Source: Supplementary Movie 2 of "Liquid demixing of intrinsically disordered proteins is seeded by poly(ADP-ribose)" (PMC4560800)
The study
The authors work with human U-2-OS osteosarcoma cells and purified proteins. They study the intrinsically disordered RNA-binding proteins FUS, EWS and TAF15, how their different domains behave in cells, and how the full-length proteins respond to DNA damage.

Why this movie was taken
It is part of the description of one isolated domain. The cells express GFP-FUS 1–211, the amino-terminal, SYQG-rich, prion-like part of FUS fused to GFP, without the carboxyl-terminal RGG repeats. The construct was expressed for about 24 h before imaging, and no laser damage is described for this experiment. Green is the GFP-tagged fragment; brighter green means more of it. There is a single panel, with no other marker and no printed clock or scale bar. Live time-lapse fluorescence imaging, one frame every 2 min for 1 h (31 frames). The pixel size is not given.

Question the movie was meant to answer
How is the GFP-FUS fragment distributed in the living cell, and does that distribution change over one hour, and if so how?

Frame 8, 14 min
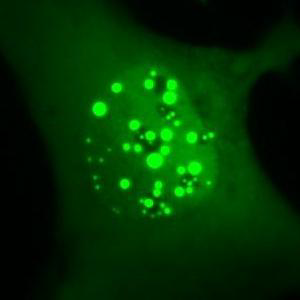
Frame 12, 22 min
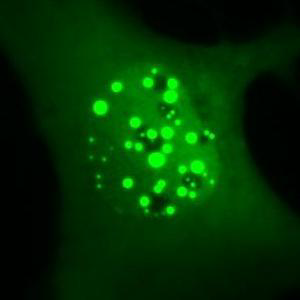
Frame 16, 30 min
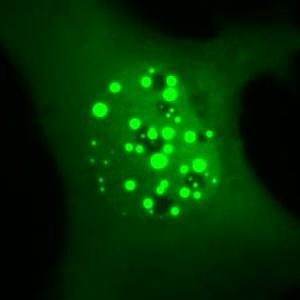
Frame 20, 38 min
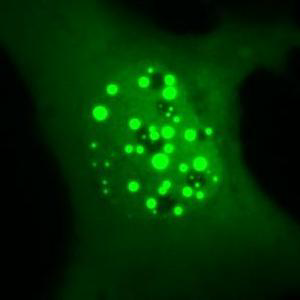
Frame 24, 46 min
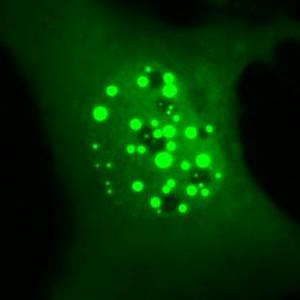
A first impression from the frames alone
A small focus separates from a condensate, stays in the dark patch for about 40 min, and probably returns to the same condensate. Seen: one small body at 10-12 min (elongated at 10 min) appears by 14 min as a lower body at the patch rim and a tiny focus inside the patch. The focus can be followed inside the patch through 46 min, moves slowly toward the rim body from about 46 min, touches it at 56 min and is gone at 58 min. Another focus deeper in the patch stays put. Earlier notes treat the split and the late loss as separate events. Established: surface tension opposes spontaneous splitting of a liquid droplet. Inference: either two bodies overlapped in depth and moved apart, or the dark compartment pinched off and held a piece of condensate and later expelled it. A compartment that holds, then releases, a foreign droplet would be unusual.

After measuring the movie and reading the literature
Apparent droplet split is probably two overlapping droplets
A tiny nuclear FUS droplet seems to bud off a neighbour and rejoin it 44 minutes later, but the neighbour shows no clear loss when the tiny one appears, so in this single event the two more likely overlapped in depth at first and probably merged at the end.

The test that would settle this, a z-stack with unsaturated exposure and a nucleolar marker, cannot be run on a single-plane movie whose contrast was adjusted. What follows concerns one event in one cell.

The movie shows condensates of the prion-like part of FUS in a U-2-OS nucleus. A small rim condensate seems to shed a tiny focus into a neighbouring FUS-poor patch and later to take it back. The sequence is real. One body, elongated at 10-12 min, is two by 14 min; the focus is followed in every frame to 56 min and is absent at 58 min. Its approach to the rim body begins near 40 min, earlier than the reader stated.

A droplet that splits must lose material: size-matched simulations predict a 10-15% loss from the rim body. It shows none clearly, 8616 before and 8478 after, then 8708-9116 once well separated. After registration the focus appears inside the rim body's old outline and hardly moves, while the rim body slides away. With a 0.6 NA dry objective, stacked droplets would easily look like one. I infer that two droplets overlapped in depth and slid apart, about 60% likely.

Evidence against must be stated. My first figure for the total, a 42% rise, was inflated by a changing aperture. A fixed aperture gives 13-28%, which fits fission as well as overlap, and a cleaner half-disc measure of the rim body is too noisy to exclude a loss. True fission therefore remains possible at about 25%.

At the end the focus touches the rim body and vanishes; the rim body gains signal, even on its far side, and the neighbour does not. Ordinary coalescence is likely, about 70%. Yet the total falls only 3-4.5%, less than in a clear merge at 46-48 min (13-17%), and the second merge control gives -8% to +1%. Nothing seen requires a compartment that holds and expels a droplet; the patch's identity and any force are untested.

The authors use this movie to report fusion and fission and mark another pair in Fig. 3g. Neither that figure nor Supplementary Fig. 4 addresses this pair. Fission followed by coalescence is published for nucleoli in cells squeezing through constrictions. The other two movies contain no such droplets.

Verdict: a correct observation whose unusual first half is more likely projection than fission, and whose second half is probably routine.

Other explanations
1. True fission of one droplet followed by return to its parent (about 25%). For: one elongated body precedes the pair; the total rise fits the simulated value (1.16-1.18); the paper calls such events fission. Against: R shows no 10-15% loss, though a focus change and display flattening could hide it.
2. F was out of focus, or newly condensed in the patch, and came into view as R moved off (about 15%). For: appears without clear cost to R. Against: near-full brightness at first sight (peak 227).
3. The dark patch pinched off, held and expelled a piece (about 5%, within rival 1). Against: no clear loss from R; F drifts gradually relative to D; nothing labels the patch or its boundary.
4. End is renewed overlap or loss of focus rather than a merge (about 30% for the end event). For: start suggests overlap is easy here; the total hardly falls. Against: R's far half and area gain while N does not.
5. Splice, repeated frames or drift: excluded for the split and stay.

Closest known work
Nearest: PMC4560800 (source, opened): same movie, reports droplet fusion and fission in general and marks another pair. Left over here: the history of one unmarked pair and a caution that overlap can look like fission.
PMC11574006 (opened, passages): nucleoli undergo fission in constrictions and smaller ones then coalesce with a bigger one nearby; same order, but driven by squeezing and in nucleoli.
PMC12254321 (opened, passages): engineered nuclear condensates coarsen and coalesce in heterogeneous chromatin; no split and return in the passages read.
PMC8613291, PMC6994494 (abstracts only): slowed nucleolar coalescence (model); fusion of polyQ-ataxin-1 nuclear droplets.

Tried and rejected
- The +42% total and the -12% end total from a check used apertures that changed size when F was present; replaced by fixed apertures (+13 to +28% and -3 to -4.5%). This removed my strongest argument against fission.
- Gaussian-fit intensities: unstable near flattened bodies (R 15,242 then 21,236 in frames 30-31).
- Watershed separation failed for touching pairs.
- First simulation did not match F's brightness; the matched one has 4 settings only.
- Late global registration (residual to 4.3 px).
- Half-disc of R as a clean loss test at the split: scatter too large.
- Fig. 3g body: area above 190 rose 71 to 101 px while elongation went from about 1.1 to 1.7 (frames 10-20); after separation one half touches a neighbour, so no verdict.

